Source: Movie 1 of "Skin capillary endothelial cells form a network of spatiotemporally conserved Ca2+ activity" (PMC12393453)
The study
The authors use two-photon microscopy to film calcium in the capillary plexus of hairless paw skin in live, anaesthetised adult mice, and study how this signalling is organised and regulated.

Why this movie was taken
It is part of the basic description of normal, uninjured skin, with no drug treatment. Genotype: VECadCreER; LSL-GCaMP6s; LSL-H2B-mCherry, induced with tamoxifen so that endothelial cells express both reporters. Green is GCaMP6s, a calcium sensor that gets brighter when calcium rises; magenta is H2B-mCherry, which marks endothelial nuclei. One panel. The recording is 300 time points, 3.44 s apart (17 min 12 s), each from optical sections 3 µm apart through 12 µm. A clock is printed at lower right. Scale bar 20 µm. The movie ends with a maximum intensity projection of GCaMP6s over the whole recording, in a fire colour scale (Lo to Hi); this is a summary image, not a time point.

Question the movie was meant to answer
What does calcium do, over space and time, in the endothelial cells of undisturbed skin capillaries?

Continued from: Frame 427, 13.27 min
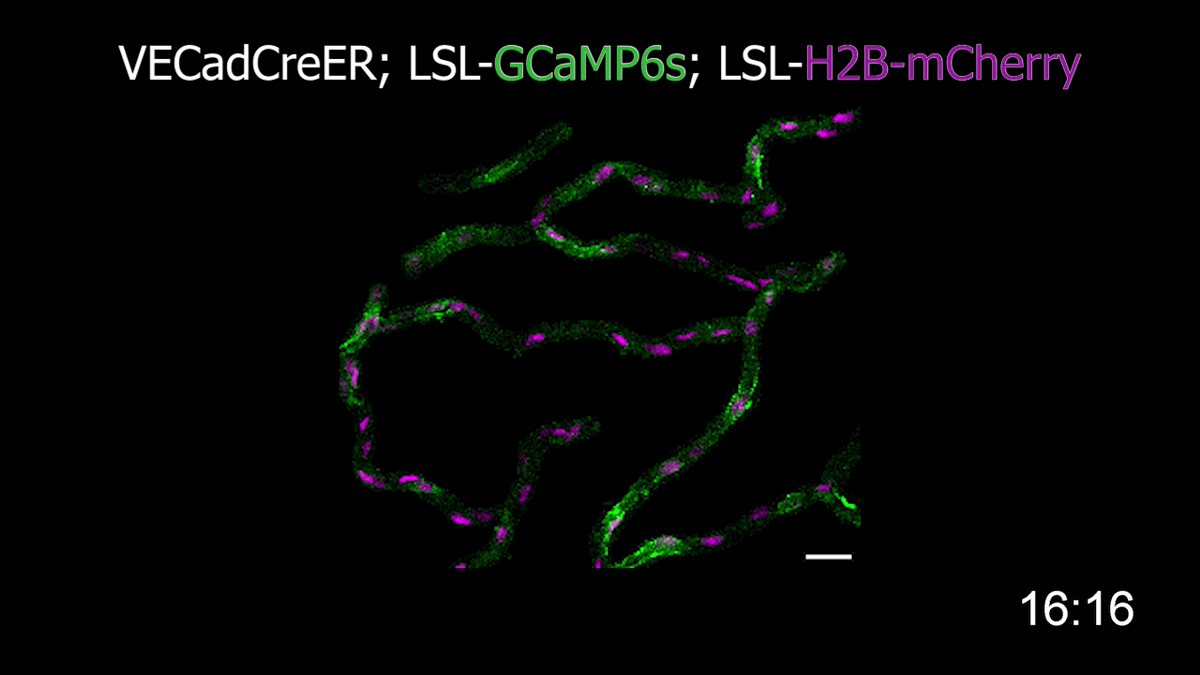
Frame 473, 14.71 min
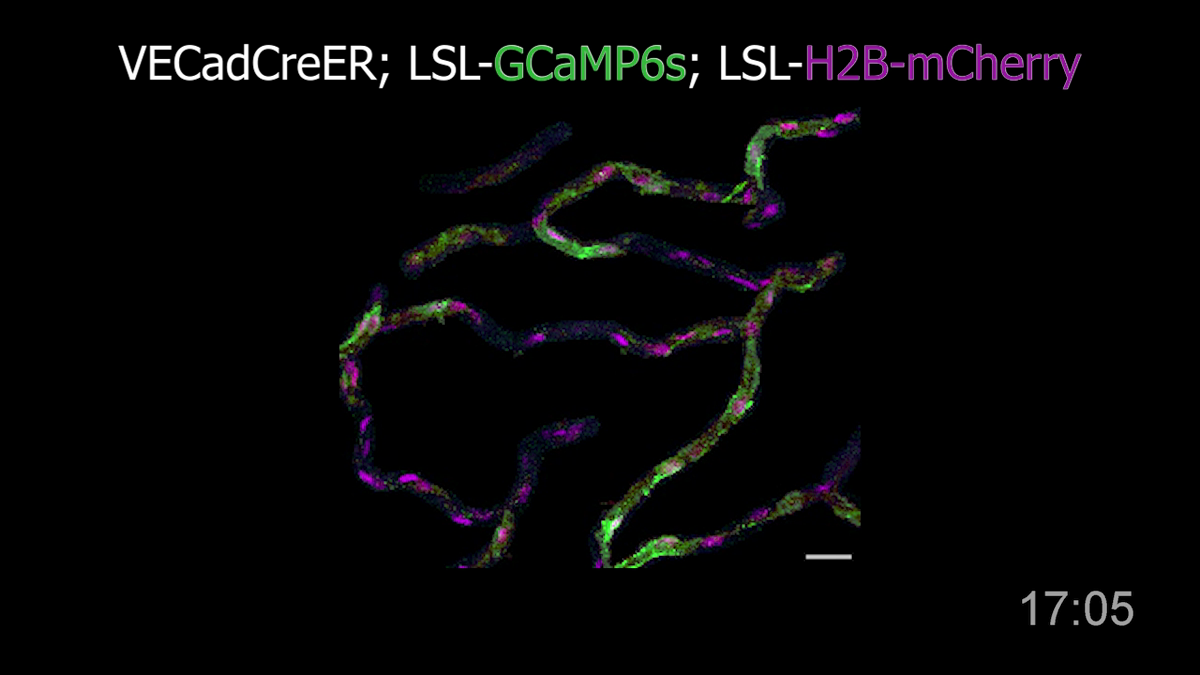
Endothelial cells are still firing locally as the recording ends. Beyond the lower-right junction, GCaMP6s along one thin cell edge is moderately bright at 16:16 on the clock. The cell on the near side, already active around 16:00, flares at 16:27-16:34, again at 16:47-16:51 and is quiet by 17:05. Over the recording neither cell reliably follows the other, so this order is better explained by independent firing than by a messenger crossing the junction.

The long right-hand vessel's lower end peaks at 16:34 and drops by 16:44; the stretch above it brightens at 16:54-16:58, and the lower end rises again at 17:05. This fits separate cells taking turns within one tube, each renewing release within tens of seconds. The loop's lower arm rises slightly by 17:05, and the isolated upper vessel fades.

The clock then stops: later brightening is a cross-fade into the whole-recording projection, not network-wide calcium entry. Already, the middle vessel's central stretch and much of the lower-left vessel look low, supporting a persistently quiet group of cells over these 17 minutes, although reporter level may contribute. A maximum projection cannot show how often cells fired or whether they fired together.

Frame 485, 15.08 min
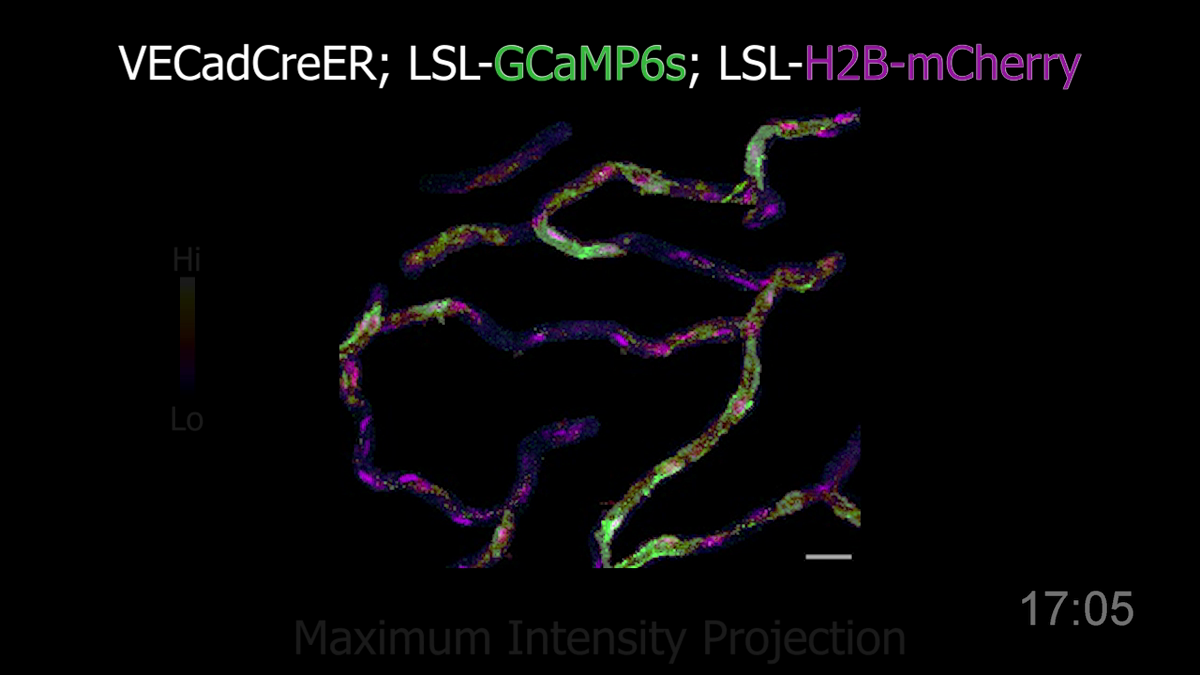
No new calcium event occurs here: the clock stays at 17:05 while the last recorded image gives way to the summary projection, which shows each place's highest GCaMP6s signal over the recording.

The emerging projection supports strong responses confined to certain endothelial cells. Signal is high in the loop's lower arm but drops abruptly along the same tube toward the right-hand junction. The middle vessel likewise falls steeply from its left end to a low central stretch, then recovers more gradually toward the right-hand junction. The sharp limits fit calcium rises that largely stop at cell borders, probably because gap-junction coupling is weak or neighbours do not reach the threshold for store release.

The low stretches, including much of the lower-left vessel and its upward side branch, still contain H2B-mCherry nuclei, so cells are present. They probably lacked large rises during these 17 minutes, although low GCaMP6s expression or small, brief pulses remain possible. The isolated upper vessel's low signal fits its repeated but modest rises.

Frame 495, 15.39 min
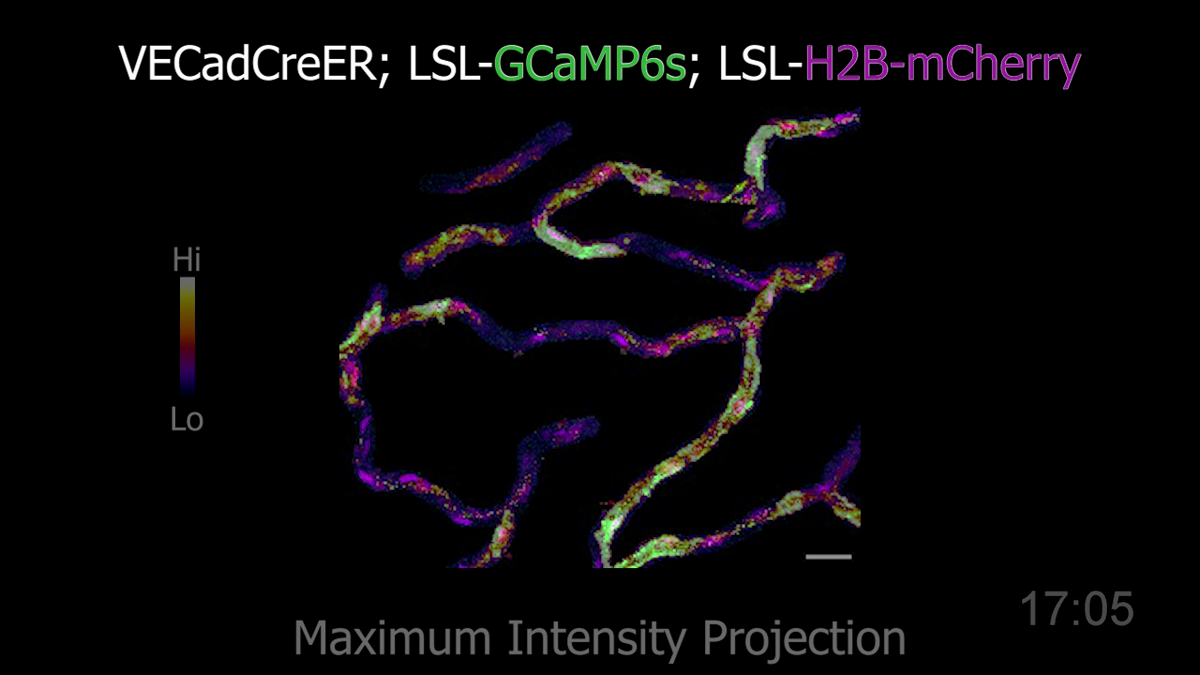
The endothelium shows no new calcium event: the clock remains at 17:05 while the summary projection strengthens, so the change is a cross-fade rather than physiology.

The projection now shows how separate responses can add up to apparently continuous activity. The long right-hand vessel carries high peak GCaMP6s signal along almost its whole length, although its upper and lower cells were seen firing at different times. By contrast, the upper-right descending limb stands out from the dim tissue below it, matching its strong pulses there and supporting rises that end near cell borders.

Much of the lower-left vessel stays low, but a patch of moderate signal there matches the single clear pulse near 15:28, so not all its cells were silent. The upward side branch is also low, while the branch below that junction is high, matching the repeated pulses seen there. Calcium rises in the lower branch therefore did not carry into the upward one.

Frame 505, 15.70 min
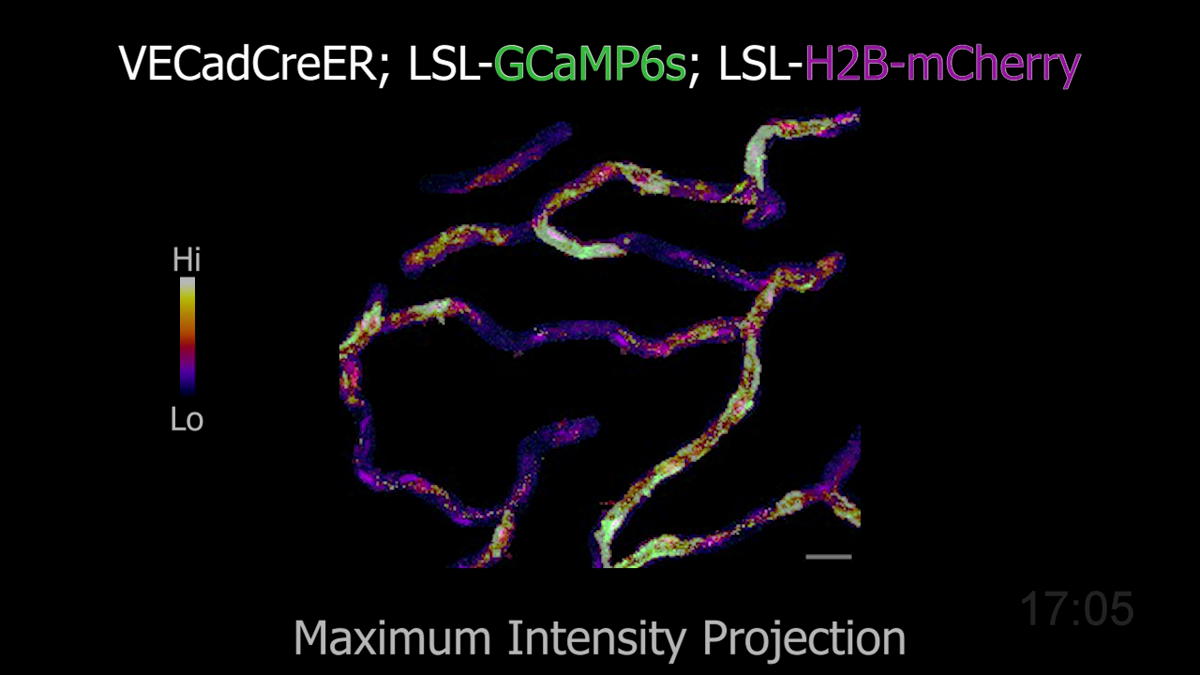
The endothelium shows no new calcium event: the clock is still fading at 17:05 while the summary projection strengthens, and its spatial pattern is unchanged.

The left side now adds to the case for locally confined signalling. Peak GCaMP6s is high where the middle vessel meets the left side and again a short way along the middle vessel, with a lower stretch between. The two regions peaked separately, for example the junction cell at 8:05 and its neighbour at 8:49, so they are probably two cells firing at different times rather than one cell of uneven thickness. Down the left-hand vessel, signal falls to intermediate and then low, so strong rises there probably did not travel far.

Some patches in the low lower-left vessel coincide with H2B-mCherry nuclei still showing through from the last live image, so they should not be counted as calcium. The moderate patch reported there extends beyond nuclear label and matches a pulse seen live.

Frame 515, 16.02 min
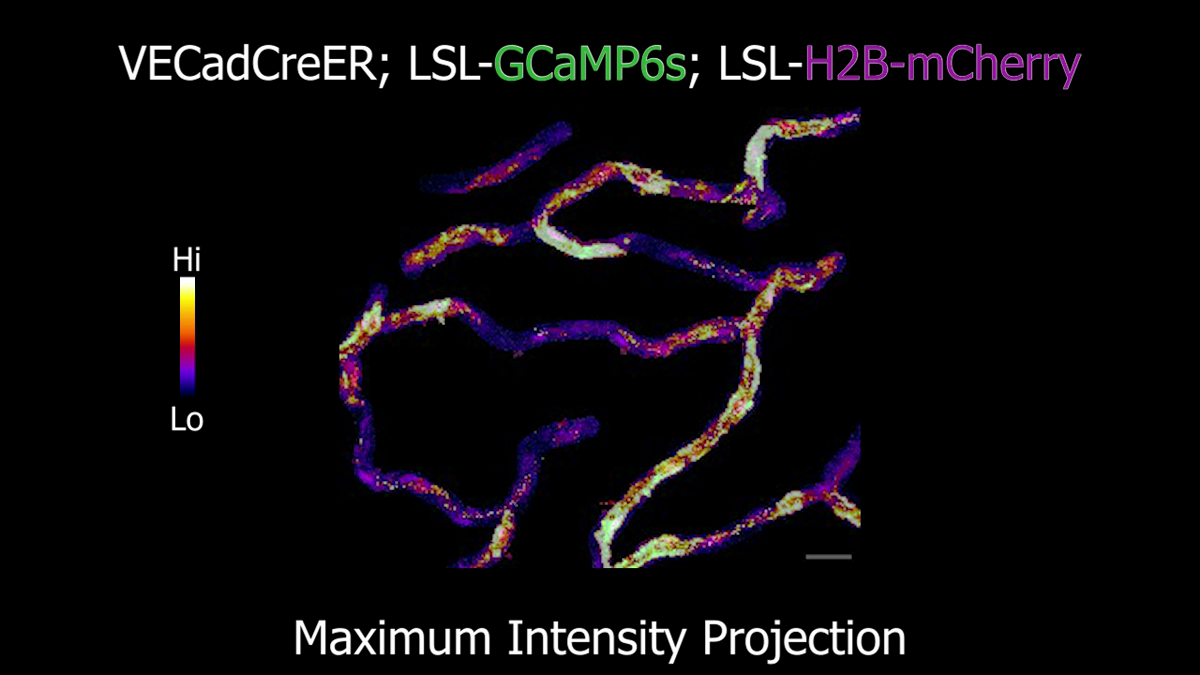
The endothelium shows no new calcium event: the last of the 17:05 clock fades out while the summary projection comes up, and the pattern along the vessels does not change.

The lower-right junction adds one more test of how far responses spread. Peak GCaMP6s is high in the vessel approaching the junction and in the branch continuing below it, where cells fired near the end, but stays low in the branch running upward. Cells meeting at one branch point therefore did not share strong responses equally. This fits weak or conditional gap-junction coupling, or differences in excitability, more than a signal passing freely into every branch. Flow could still differ between branches, and lower reporter expression or a tube leaving the imaged depth could also reduce the signal there.

Traces of the last live image may still be blended in, so fine differences in brightness should not be read as differences in calcium.

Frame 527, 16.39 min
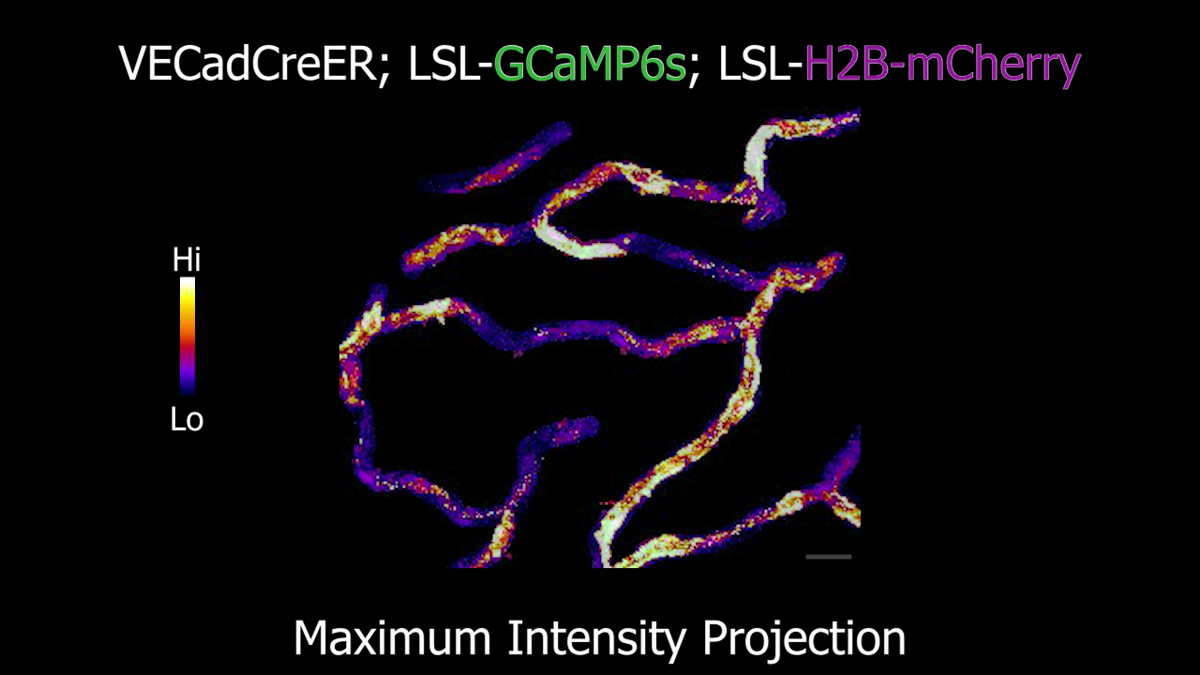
The endothelium shows no new calcium event: the summary projection only brightens slightly as the last traces of the live recording fade, and its pattern holds.

The sharp limits of strong responses are therefore unlikely to be left over from the blend. The loop's lower arm still drops from the top of the GCaMP6s scale to near the bottom within a short distance along one tube, and the upper-right descending limb ends as abruptly. A messenger leaking freely between cells would probably leave a graded decline, so these edges favour responses that mostly end at cell borders, although stepwise differences in reporter expression could look similar.

Isolated bright specks in the low stretches, such as the tube between the loop's lower arm and the right-hand junction, are not good evidence of subcellular calcium release, because a maximum over 300 time points also keeps single noisy pixels.

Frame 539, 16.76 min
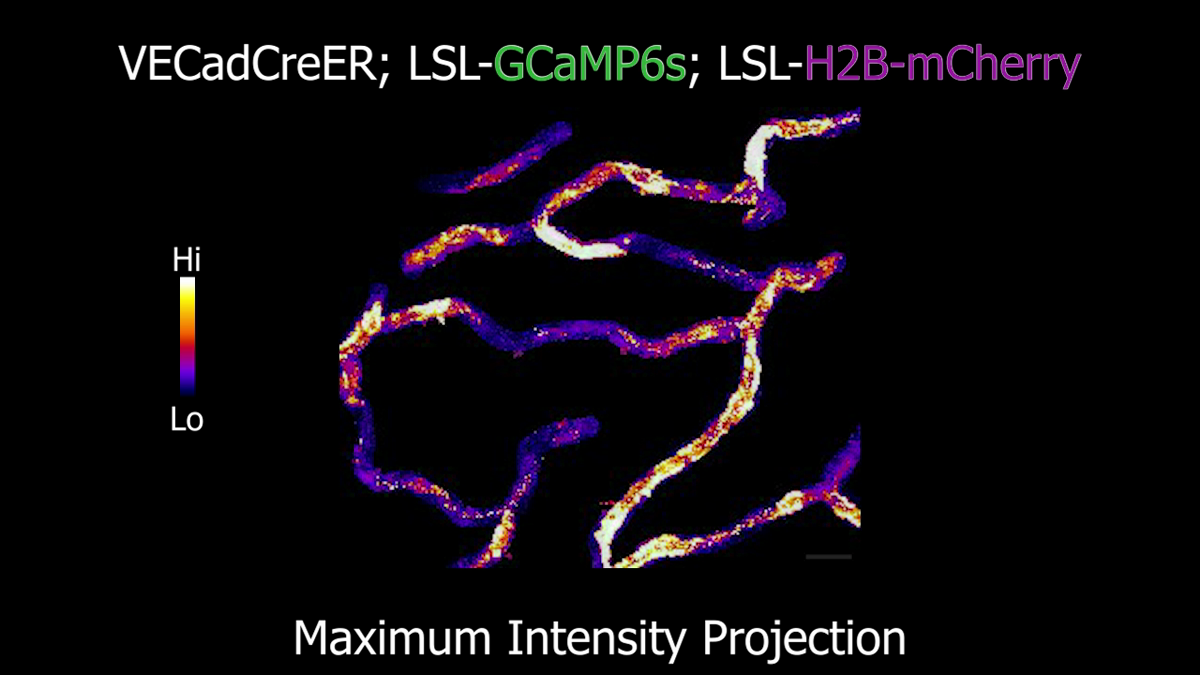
The endothelium shows no new calcium event: the live recording is over and the summary projection holds almost unchanged, brightening only as the cross-fade finishes.

The upper loop adds evidence that the unit of response is often a single cell. Near its upper-right end, peak GCaMP6s forms a narrow oblique streak and a thin line along one edge of an otherwise low tube, and the bright patch closer to the bend tapers to points. Capillary endothelial cells are long, thin and overlapping, so a responding cell's tapered end probably lies beside or over a quieter neighbour here. Uneven cytoplasmic thickness could produce a similar streak.

The loop's lower arm and the upper-right descending limb sit at the top of the scale, so their peaks cannot be compared and a shallow gradient inside them could be hidden. Their steep edges remain, but whether weak coupling, differing excitability or reporter level sets them is still open.

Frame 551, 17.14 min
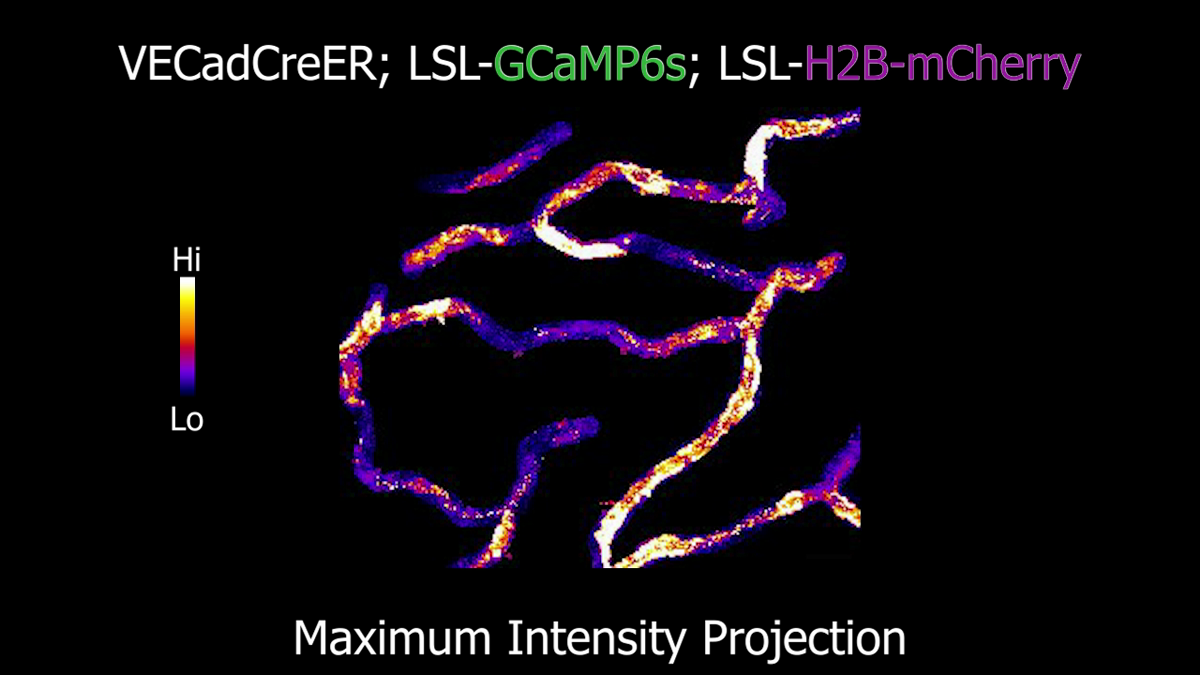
The endothelium shows no new calcium event: the summary projection is now essentially fully faded in and its pattern is fixed.

Not every response ends abruptly, however. Toward the right-hand junction, the middle vessel's peak GCaMP6s climbs in patches from low in its central stretch through intermediate to fairly high, unlike the steep edge of the loop's lower arm. A messenger weakening as it crosses gap junctions could leave such a gradient, but so could thin, overlapping cell ends or separate modest responses at different times.

Over the 17 minutes, then, undisturbed capillaries combined repeatedly active cells, occasional responders and persistently low stretches. A few rises shifted along about 15-25 µm of the tube entering the upper-left branch point, but no network-wide wave occurred. Differences in excitability or local stimulus, with limited coupling, probably underlie this, but none was tested here.

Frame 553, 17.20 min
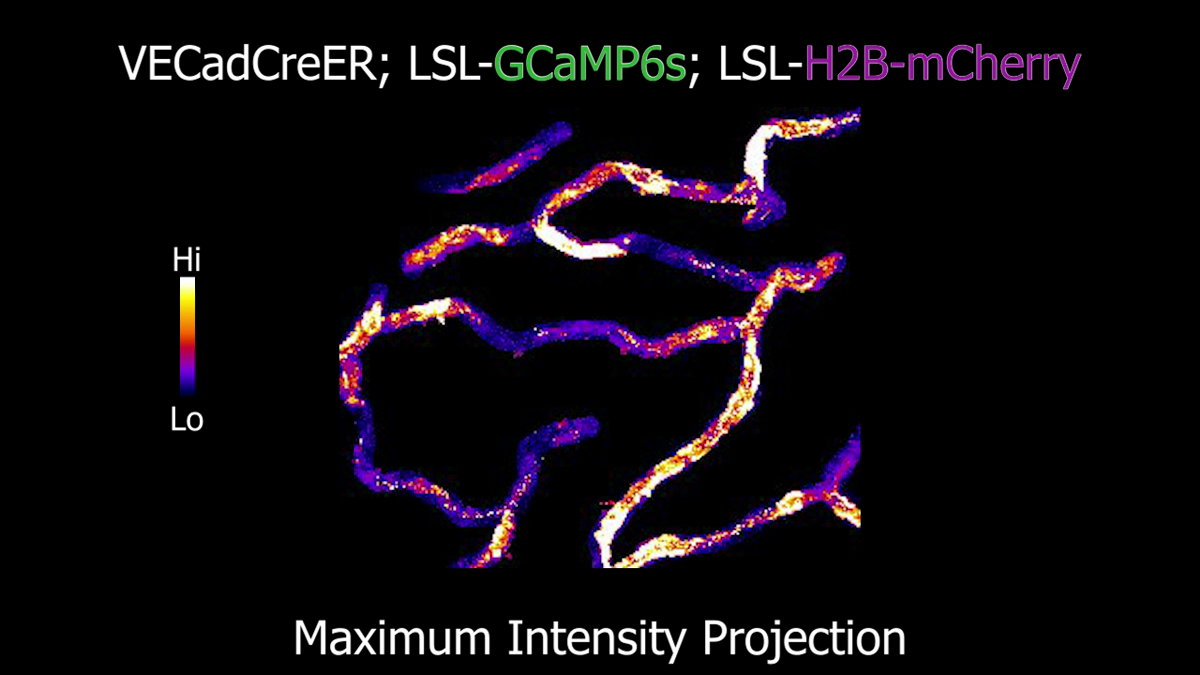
The endothelium shows no new calcium event: this is the same finished summary projection, with each place's peak GCaMP6s signal unchanged, so the movie ends without further physiology.

What remains is a record of which cells reached high calcium at least once. Strongly responding cells share tubes and junctions with stretches that stayed low, such as the tube running from the loop's lower arm to the right-hand junction. Being in the same vessel, and probably seeing similar blood, was therefore not enough to make neighbours respond alike, which points to differences between cells or very local cues. Absolute brightness also depends on how much reporter each cell makes, so normalising each cell to its own baseline would be needed to rank them. Blocking gap junctions or store release would test whether coupling or excitability sets the limits.

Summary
Capillary endothelial cells form thin-walled tubes, and GCaMP6s shows their calcium changing without injury or drugs. Over 17 minutes, scattered cells raised and cleared calcium on separate schedules, while nuclei stayed in place. The stretch past the upper-left branch point, also called the loop's lower arm, fired around 0:17-0:27 and 1:08-1:32, most strongly near 3:40-4:00, then at 5:50-7:00 and 8:40-9:30, with weaker pulses later; signal shifted between two nuclei. The leftmost middle-vessel cell responded strongly at 0:27-0:58, 6:52 and 8:42-9:10. The upper-right descending limb fired around 4:45-5:25 and 10:50-11:15. Cells on either side of the lower-right junction pulsed about 20 times each, and the long right-hand vessel stayed active through shifting local responses. Much of the middle vessel's centre and the lower-left vessel stayed low. Brief pulses probably reflect store release and pump clearance, and longer ones repeated release or entry, but neither was tested. After 17:05, the movie shows only the summary projection.

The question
Undisturbed capillary endothelium signals locally and unevenly: some cells fire repeatedly, some occasionally, and others show no large rise. At most about a third of the followed sites were active at once. A few rises shifted 15-25 µm along the tube entering the upper-left branch point, but no network-wide wave occurred. The movie answers the descriptive question clearly for this field, and only partly for coordination. The live frames show the timing; the finished projection shows where high signal occurred, not when. Cell borders are unlabelled, and reporter level may vary. One region in one anaesthetised mouse cannot establish typical rates, and the movie cannot identify triggers or regulators.

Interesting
1. The cell just before the lower-right junction was active for about half the recording, with peaks typically 40 s apart but gaps up to almost two minutes. The cell beyond the junction pulsed nearly as often, with no consistent order between them. Repeated store release with variable input could explain this. Confidence is high for repetition, low for mechanism. Blocking IP3 receptors or store refilling would test it.

2. The loop's lower arm forms one block in the projection, yet its two nuclear regions peaked in changing order. Two weakly coupled cells could explain this and the sharp outer edge. Confidence is moderate for separate responses, low for coupling. This study's captions report sustained activity after loss of the gap-junction protein Cx43, so Cx43 may help limit responses as well as link cells. Membrane labelling with single-cell photostimulation would test coupling.

3. Nearly all the long right-hand vessel reached high signal, while the lower-left vessel stayed mostly low. Local flow, tissue cues or cell identity could set activity, as could reporter level. Confidence is high for the pattern, low for its cause. The study's repeat-imaging captions report that cells keep their activity status after 24 hours and 14 days, which favours a lasting property of the cell or its surroundings. Baseline-normalised calcium and blood-cell velocity in the same vessels would help separate these.

